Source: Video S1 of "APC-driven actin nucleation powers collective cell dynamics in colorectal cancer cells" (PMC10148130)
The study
The authors use human colorectal cancer SW480 and HCT116 cells stably expressing full-length wild-type APC (APC-WT) or APC-m4, a form with two changed amino acids (L2539A I2541A) that cannot nucleate actin filaments but still binds actin monomers. They ask what APC's actin nucleation does in cell sheets. The SW480 cells' own APC is truncated and lacks the C-terminal part where this activity lies.

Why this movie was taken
It is the live comparison of cell-cell junctions in confluent SW480 monolayers. Cells were transiently transfected with E-cadherin-GFP, a marker of adherens junctions; the colour gradient shows its signal intensity. Left: APC-WT; right: APC-m4 (labels appear on a text card). Each panel shows a junction; the paper calls the tricellular sites at its two ends vertexes. Confocal imaging, one time point every 2 min for 20 min; the number above each panel starts at 0. Playback 4 frames per second. Scale bar 5 µm.

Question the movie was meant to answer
How do the junction and its vertexes behave over 20 min in each cell line, and do the two lines differ?

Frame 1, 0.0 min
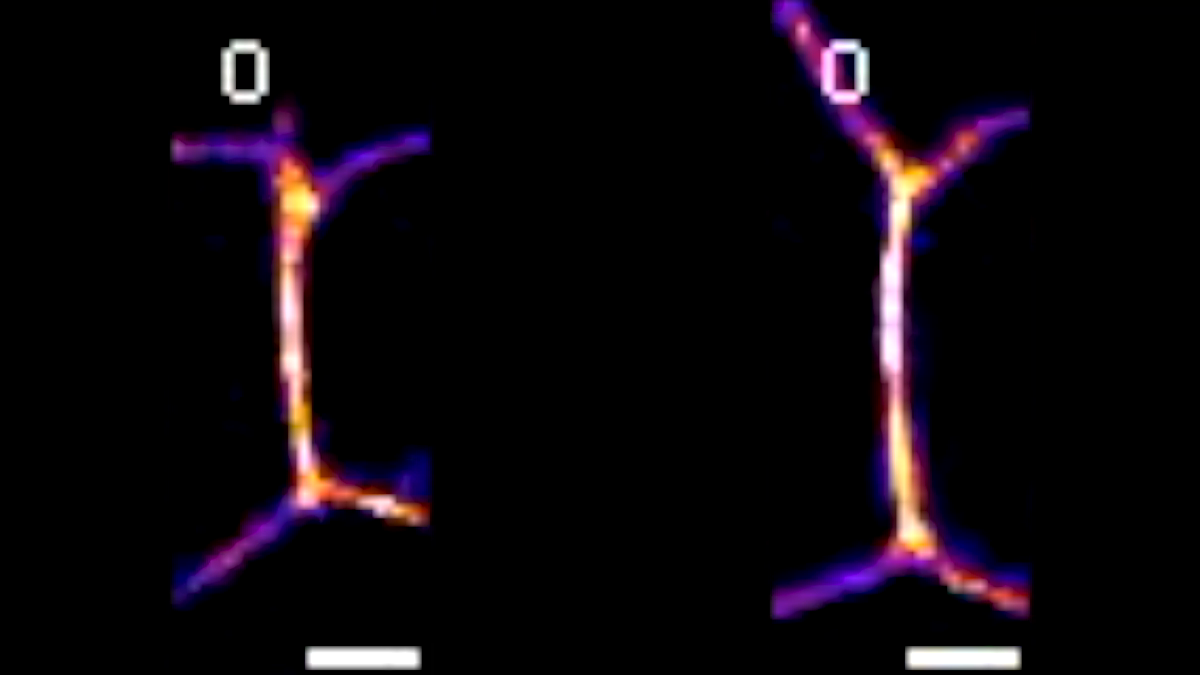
In each panel, two SW480 cells adhere along a shared junction that ends at two vertexes, where neighbouring cells join them. E-cadherin from both cells binds across the gap, and catenins couple its cytoplasmic tails to actin. In epithelia generally, actomyosin pulls along and on these junctions while new actin assembly supports them, so a vertex holds its place only while the forces from its converging junctions balance. The SW480 cells' own truncated APC lacks the nucleating region, so APC-WT should restore this activity, whereas APC-m4 binds monomers without nucleating filaments. The comparison therefore asks whether APC-made actin affects how junctions and vertexes move.

At the start, both cell pairs have a continuous, nearly straight contact, about 14 µm long in APC-WT and 17 µm in APC-m4, with E-cadherin-GFP along its whole length. Adhesion is thus established in both, and the straightness is compatible with tension but does not measure it. Most flanking junctions are dimmer, probably because transient transfection leaves some neighbours without the tagged protein. The APC-WT upper vertex is elongated, its left-hand side junction joining about 2 µm farther out than the right-hand one, perhaps two closely spaced three-cell sites; the others form simpler Y shapes. Mobility cannot be judged yet.

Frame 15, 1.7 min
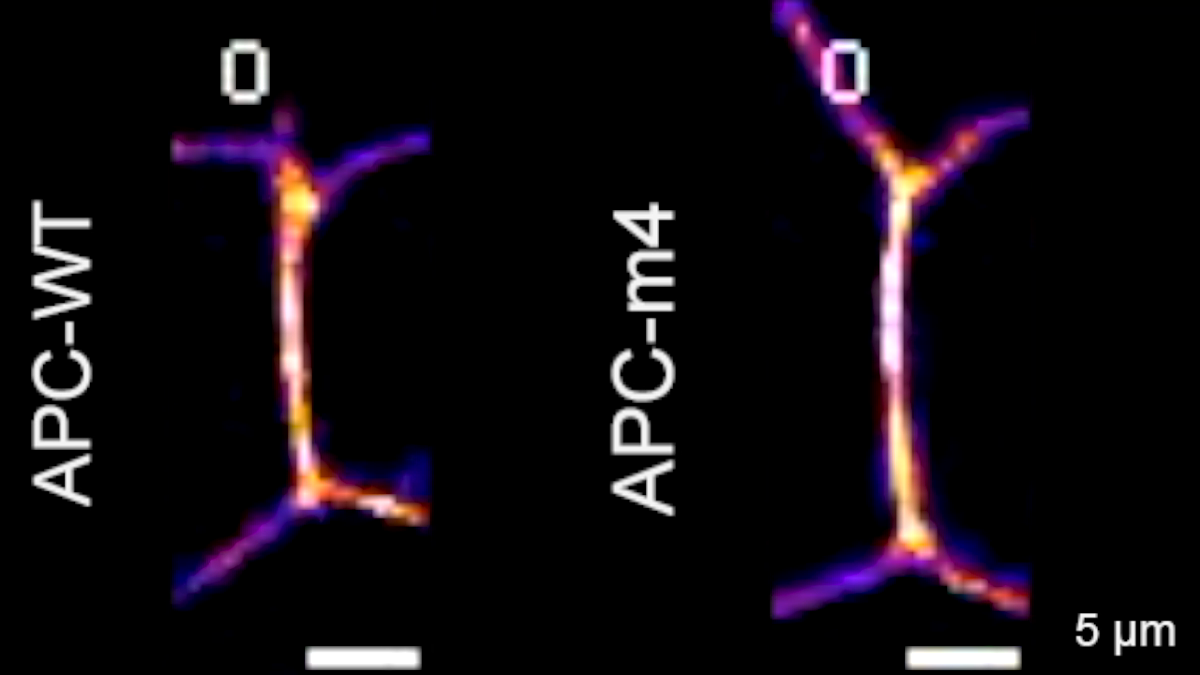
Neither junction has had time to change: both panels' own clocks still read 0, and the E-cadherin-GFP pattern is identical throughout because the first time point is being held while the labels fade in. This stillness therefore says nothing about junction stability in either line, and no vertex movement or cadherin turnover can be inferred from it.

The labels confirm that the shorter contact belongs to the APC-WT cells and the longer one to the APC-m4 cells. That difference in starting length is one junction against one, so it cannot be credited to APC's actin nucleation. The useful test begins at the 2 min time point, when each vertex can be compared with its own starting position.

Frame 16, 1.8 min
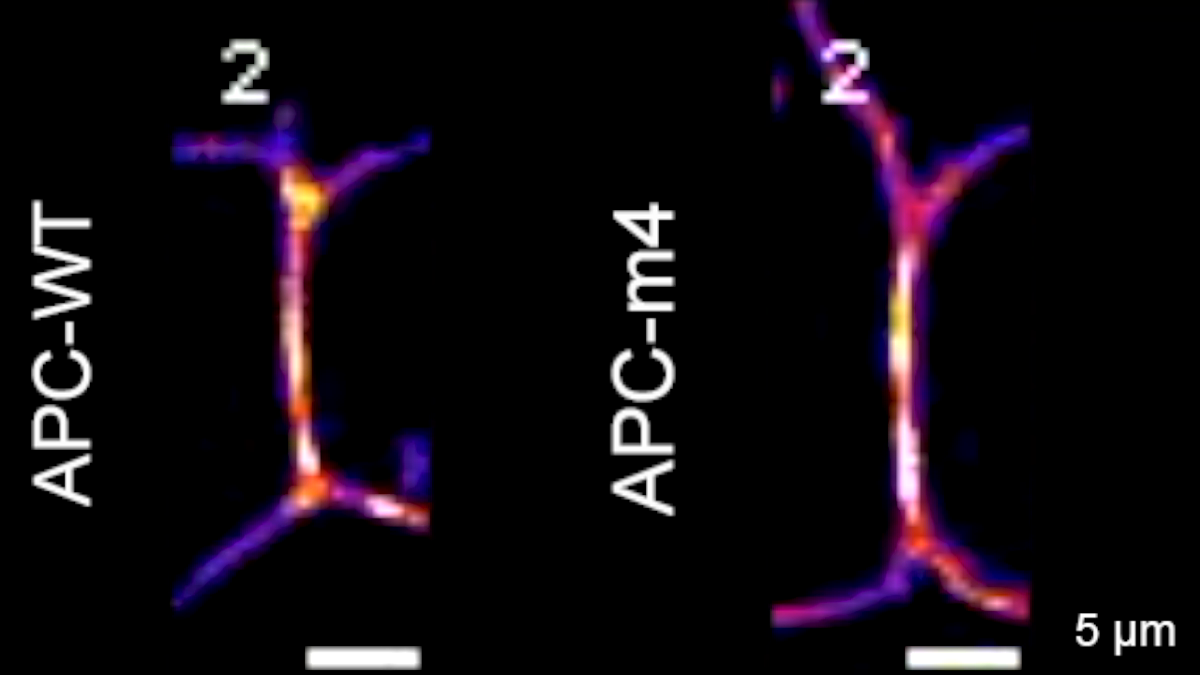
At the first real time step (2 min on the panels' clocks), the APC-m4 cells' junctions dim at both vertexes while the whole visible network shifts; both APC-WT vertexes stay within about 0.2 µm. In APC-m4, the upper vertex travels roughly 1 µm, but the shared contact and the flanking junctions move the same way by about 0.5 µm or more. Much of that travel is therefore stage drift or movement of the whole group of cells, not a vertex slipping on its own. The distance between the two vertexes falls by at most 0.7 µm, and the changing shape of the lower one makes even that uncertain.

Some reshaping remains once the shared shift is allowed for. The upper left-hand side junction becomes steeper, and the left-hand side junction at the lower vertex bends more sharply where it meets the contact, so neighbouring cell borders are being remodelled. E-cadherin-GFP at both APC-m4 vertexes drops faster than in the field as a whole. Cadherin leaving the vertexes, lateral movement along the contact or a small focus change accompanying the shift could each explain this. Weaker actin support is a possible cause, but forces and actin are not visible here.

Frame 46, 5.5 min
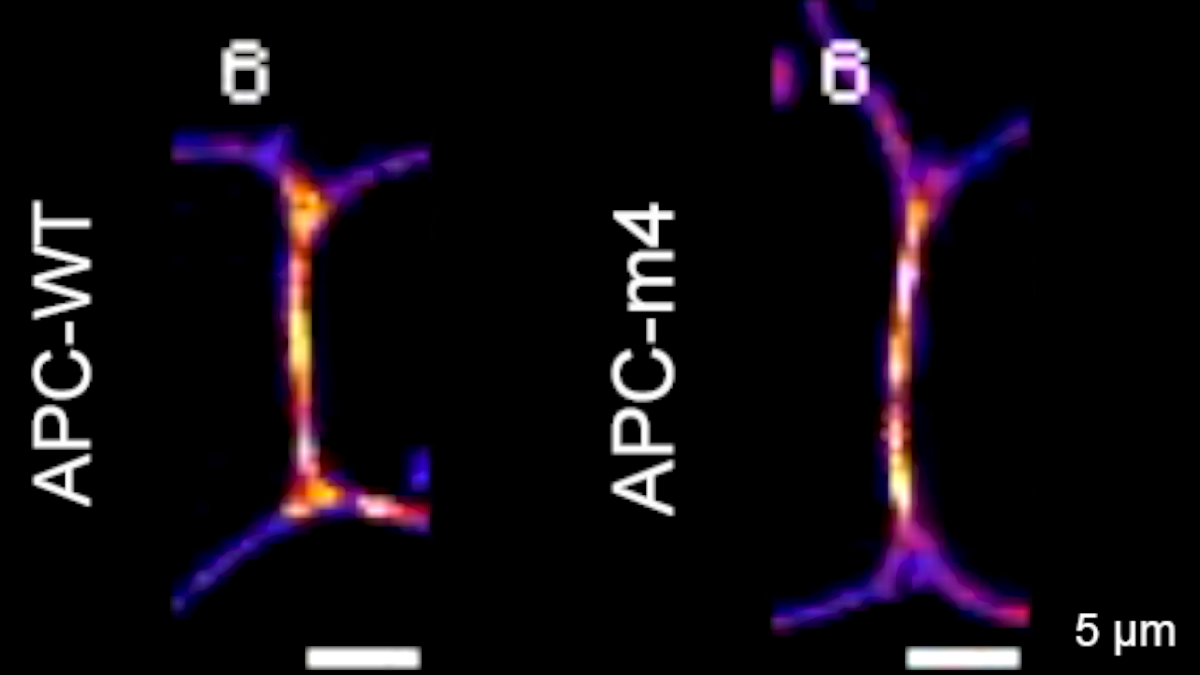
The APC-m4 cells remodel both ends of their contact, while the APC-WT vertexes hold to within about half a micrometre. By 6 min on the panels' clocks, the APC-m4 upper vertex has moved outward by about 0.5–0.8 µm, and the lower vertex has moved outward by a similar amount, so the contact lengthens from about 16.3 to 17.7 µm. These moves are in opposite directions, which whole-field drift cannot produce.

At the APC-m4 lower vertex, the side junctions separate around a small E-cadherin-poor arch by 4 min, and by 6 min the site is a broad, dim triangle. Its edge facing the cell below retreats by roughly 0.8 µm, so the vertex is widening rather than being invaded by that cell's tip. Probably adhesion there is loosening as the side junctions pull apart; membrane tilting out of focus could look similar. The contact also tilts slightly and its E-cadherin becomes patchier, while signal just inside the upper vertex brightens again by 6 min, so its dimming is not a one-way loss. In APC-WT, E-cadherin also redistributes and stays strong at both vertexes, so a steady vertex does not require static cadherin. Weaker actin support could explain the APC-m4 changes, but one junction per line cannot establish it.

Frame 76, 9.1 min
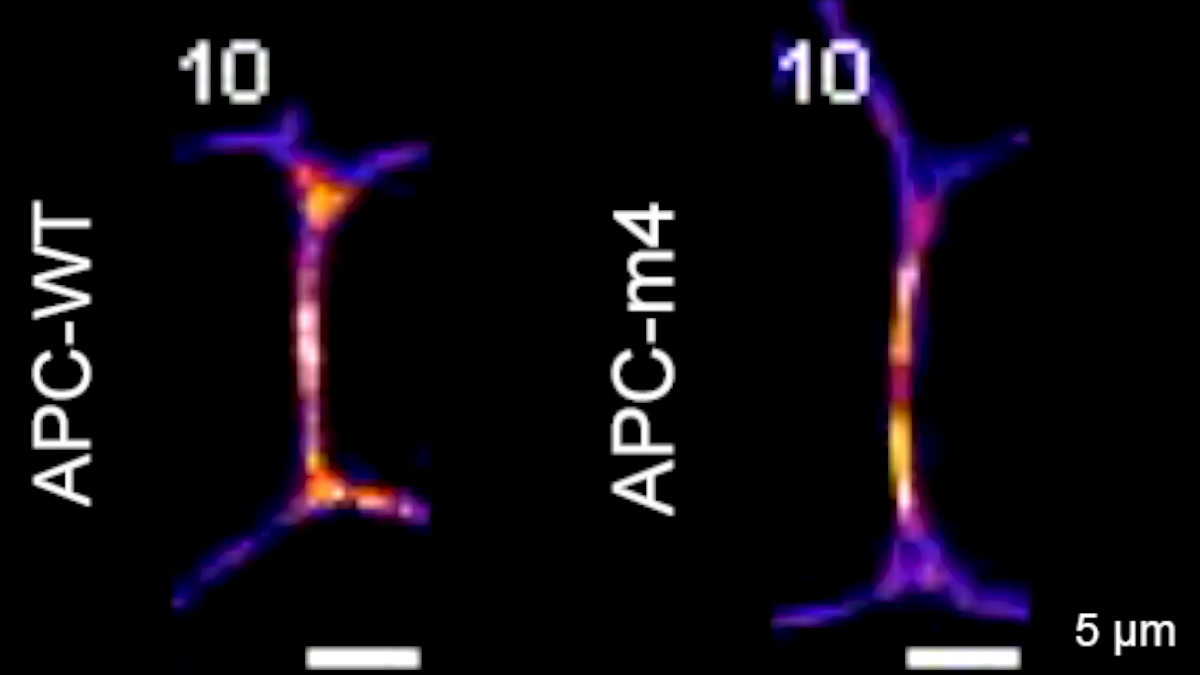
The APC-m4 cells' upper vertex now opens as the lower one had. At 8 min its arms separate around a small E-cadherin-poor pocket, and by 10 min this has partly refilled while E-cadherin-GFP fades at the vertex and its right-hand side junction. The vertex does not sink inward; it stays near its outer position, and the contact reaches about 18 µm, its longest so far. The lower vertex stays a dim triangle around darker pockets, so its opening has lasted several minutes. Along the contact, E-cadherin separates into two strong stretches with a weaker gap between them, while the cells stay joined.

The APC-WT contact moves too. It slides sideways bodily by about half a micrometre while its flanking junctions largely hold, and its upper vertex travels nearly 1 µm, so the APC-WT vertexes are not immobile. The contact nearly keeps its length, and E-cadherin remains strong at both ends.

The difference now lies more in vertex organisation than in movement alone. In fly embryos, weakening actin crosslinking at tricellular junctions makes E-cadherin gaps there more frequent (PMC11888364). A comparable loss of actin support could open the APC-m4 vertexes, but endocytosis, membrane tilt or focus changes could also dim them, and actin is not imaged.

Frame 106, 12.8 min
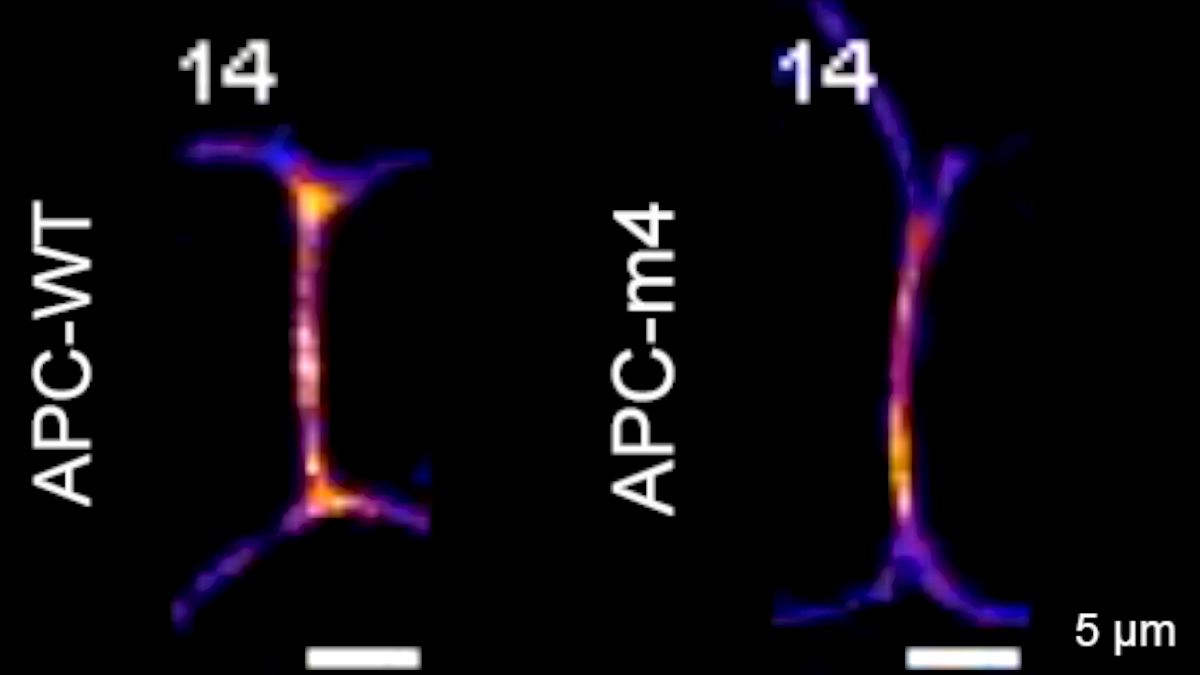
The APC-m4 cells reshape their upper vertex again. The fork sinks about 1.2 µm toward the contact, rather more than half of this by 12 min, and only then does one arm change: by 14 min on the panels' clocks, the right-hand side junction has swung steeply upward and its outer part has faded almost from view, narrowing the cell tip wedged between the arms. The contact shortens by about 1 µm. The lower vertex, open since about 4 min, narrows toward an inverted Y but stays dim, so its opening is partly reversible. E-cadherin fades from the upper stretch of the contact, which now bows slightly; the cells remain joined.

In APC-WT, both vertexes shift by only about half a micrometre and keep strong E-cadherin, even as the lower right-hand side junction dims.

Probably APC-m4 arms and vertexes are less well anchored against neighbours' pulls. The faded arm need not mean lost adhesion: membrane leaving focus or cadherin turnover could explain it.

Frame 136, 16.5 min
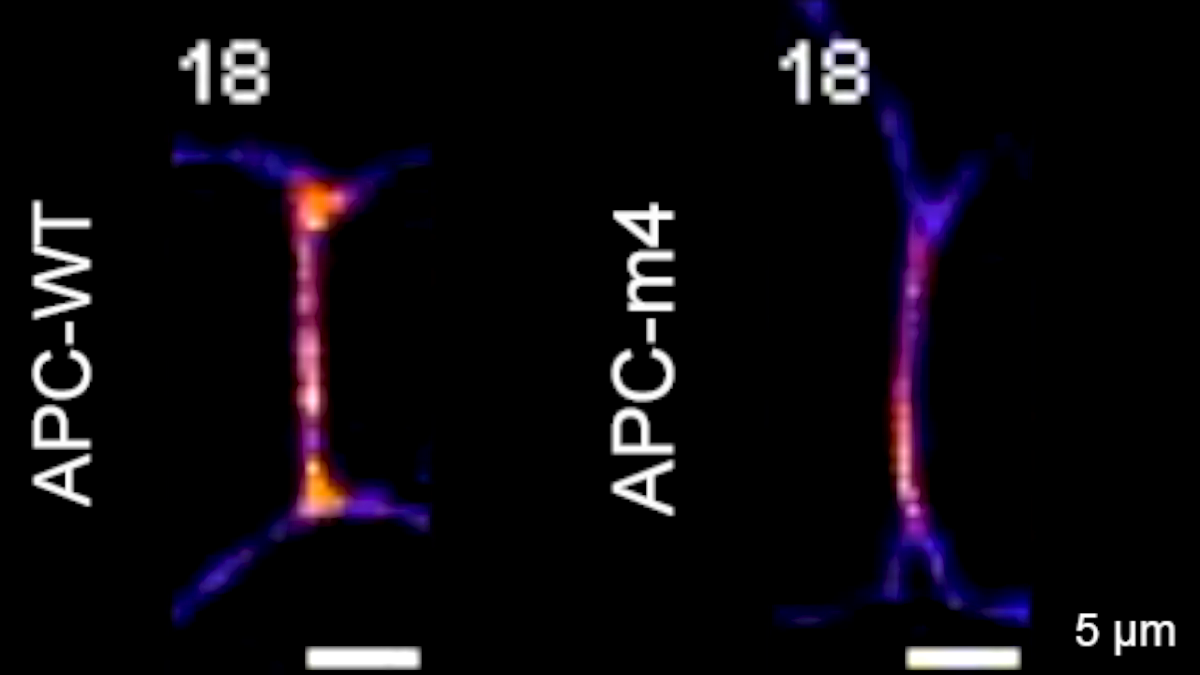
The APC-m4 cells' contact shortens from both ends, to about 15.3 µm by 18 min. The lower vertex reopens, so the narrowing seen by 14 min was temporary: its two side junctions separate through 16 and 18 min into steep legs around an E-cadherin-poor arch, and the split climbs more than 1 µm into the contact, mostly by 16 min. The cell below is probably pushing its tip between the pair, or adhesion there is unzipping. The upper fork also sinks, by about 0.5–1 µm between 14 and 16 min; after that its right-hand arm swings back outward and the fork widens. E-cadherin-GFP dims along the contact at 16 min, then brightens somewhat in its lower stretch by 18 min, and the upper vertex stays dim; the cells remain joined.

In APC-WT, the lower vertex holds its place and the upper one moves inward by about 0.6 µm; both keep strong E-cadherin while some side junctions dim. Bleaching or focus may contribute to the fading, but would not readily explain the changing APC-m4 geometry. Repeated opening and swinging fits poorly balanced forces at vertexes lacking APC-made actin, still an inference from one junction per line.

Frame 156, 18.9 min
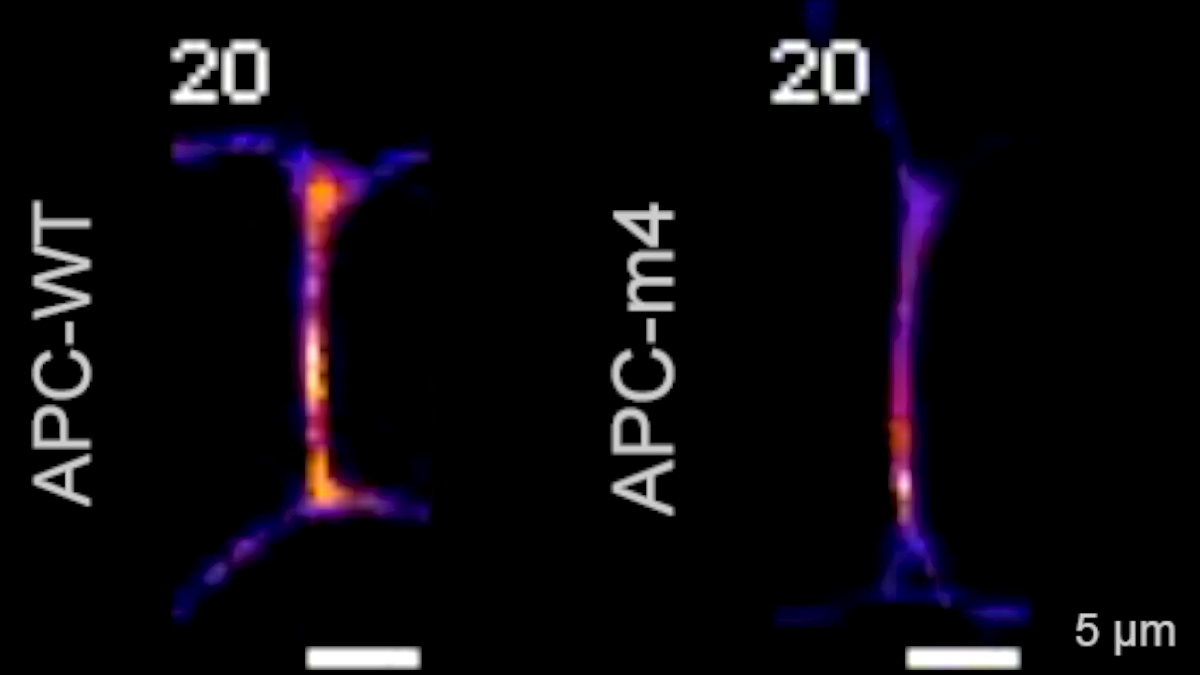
The APC-m4 cells reshape their upper vertex once more at the last time point (20 min on the panels' clocks). The fork fills into a faint triangle and its floor moves about 0.7 µm outward, while the right-hand arm fades almost completely, and the contact lengthens again by about 1 µm. E-cadherin-GFP changes little in the already dim upper contact but drops sharply along its middle and lower part, leaving its strongest cluster just above the lower vertex. That vertex stays split, but faint signal now bridges its legs around a small dark pocket. The cell tips are probably shifting against weakly anchored junctions, though the diffuse triangle could partly be membrane tilting through focus.

In APC-WT, the upper vertex makes its largest single move, about 0.9 µm, while the lower one shifts only about 0.2 µm. Both keep strong E-cadherin, even as it concentrates mid-contact. A vertex can thus move and still stay rich in cadherin.

Over 20 min neither contact breaks or collapses, so APC-m4 cells still adhere; what differs is vertex organisation, contact-length stability and E-cadherin retention. The APC-m4 signal falls across the whole field, not only at the vertexes, so bleaching or focus may contribute. APC-nucleated actin reinforcing vertexes would fit, but actin is unseen and each line is represented by one junction.

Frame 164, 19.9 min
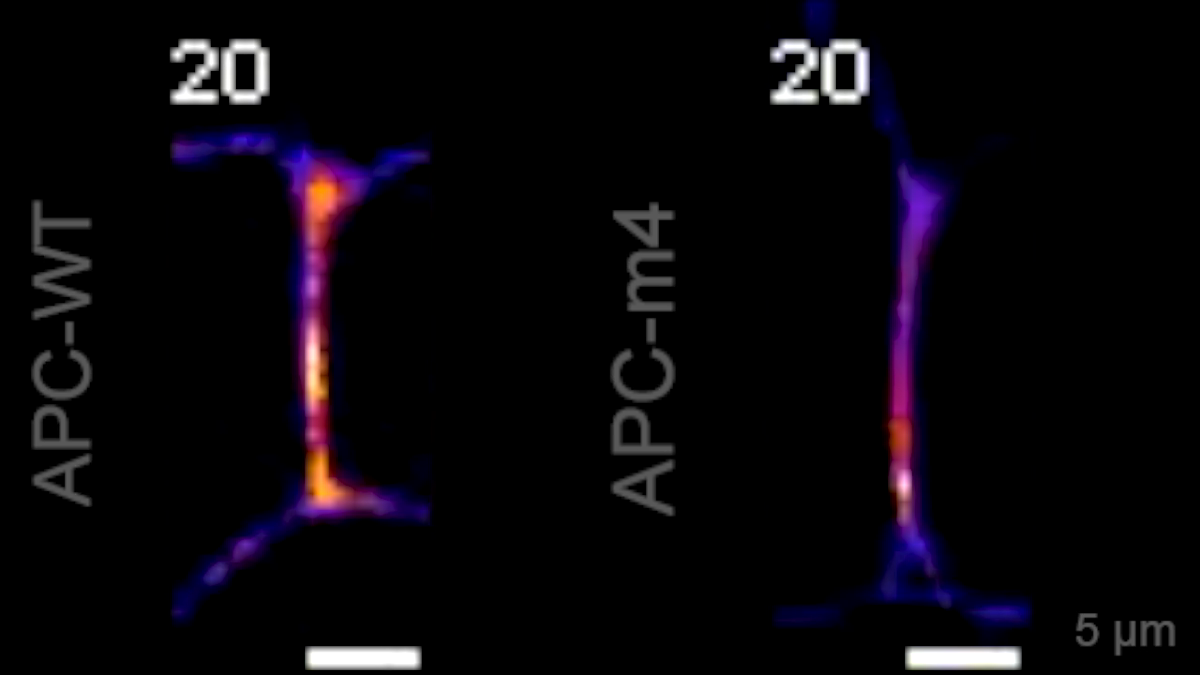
Neither cell pair has been imaged any further: both panels' clocks stay at 20 and the E-cadherin-GFP pattern is identical throughout, because the last time point is held while the labels fade. The stillness says nothing about stability in either line and is not a sign that the APC-m4 vertexes have settled.

The APC-m4 cells' final state, with a dim upper vertex and a split lower one, is best read as one moment in an ongoing fluctuation, since both vertexes had reversed direction earlier. Whether they would recover, or the contact would eventually come apart, lies beyond this recording. The APC-WT cells end with E-cadherin still concentrated at both vertexes, as would be expected if APC-nucleated actin helps anchor cadherin there. Testing that would need actin imaged alongside E-cadherin, and vertex movement measured across many junctions per line.

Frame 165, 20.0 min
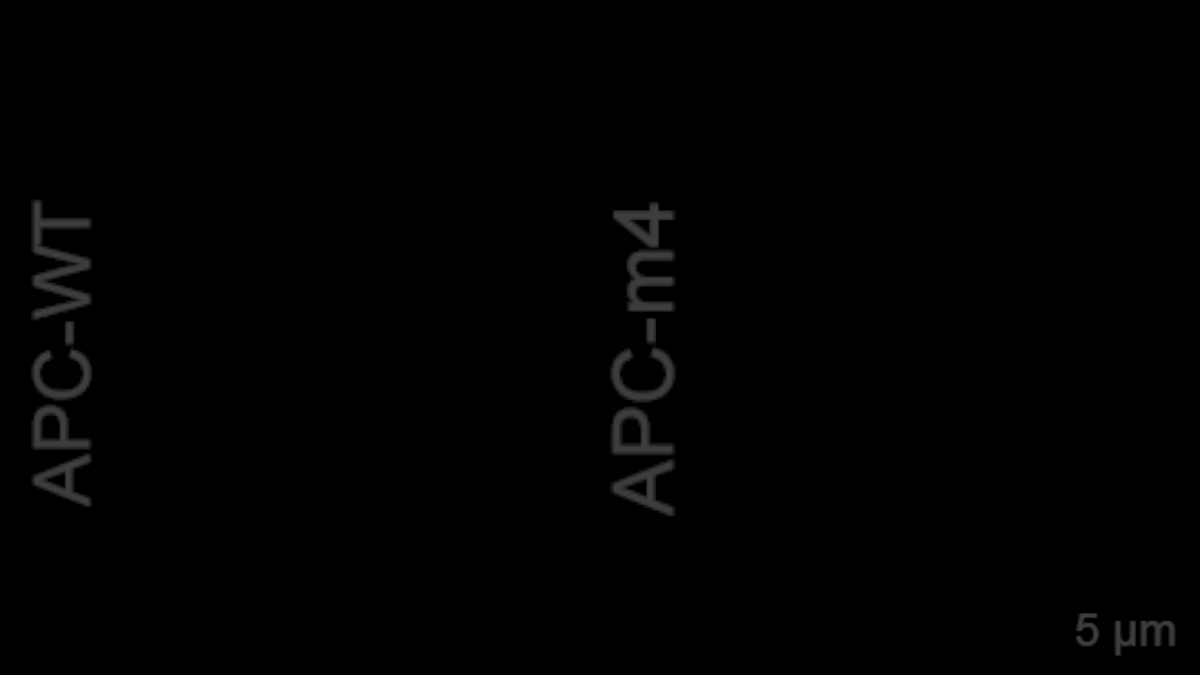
Neither cell pair is shown any more: the recording has ended and only the fading labels remain, so the sudden absence of E-cadherin-GFP in both lines is the end of the movie, not cadherin loss or junction breakdown. The last biological evidence is still the 20 min time point.

Taken over the whole recording, both APC-WT and APC-m4 cells kept their shared contact, so APC's nucleating activity was not needed to hold this pair together for 20 min. The APC-m4 vertexes repeatedly opened and changed shape, and their contact length swung over almost 3 µm. The APC-WT contact swayed sideways by about 1 µm but kept its length to within about 0.8 µm, with vertexes that stayed rich in E-cadherin. APC-made actin helping to anchor cadherin where several cells pull on one point would explain this. That remains an inference: actin and force were not imaged, E-cadherin dimmed across the whole APC-m4 field rather than only at vertexes, and each line is represented by one junction.

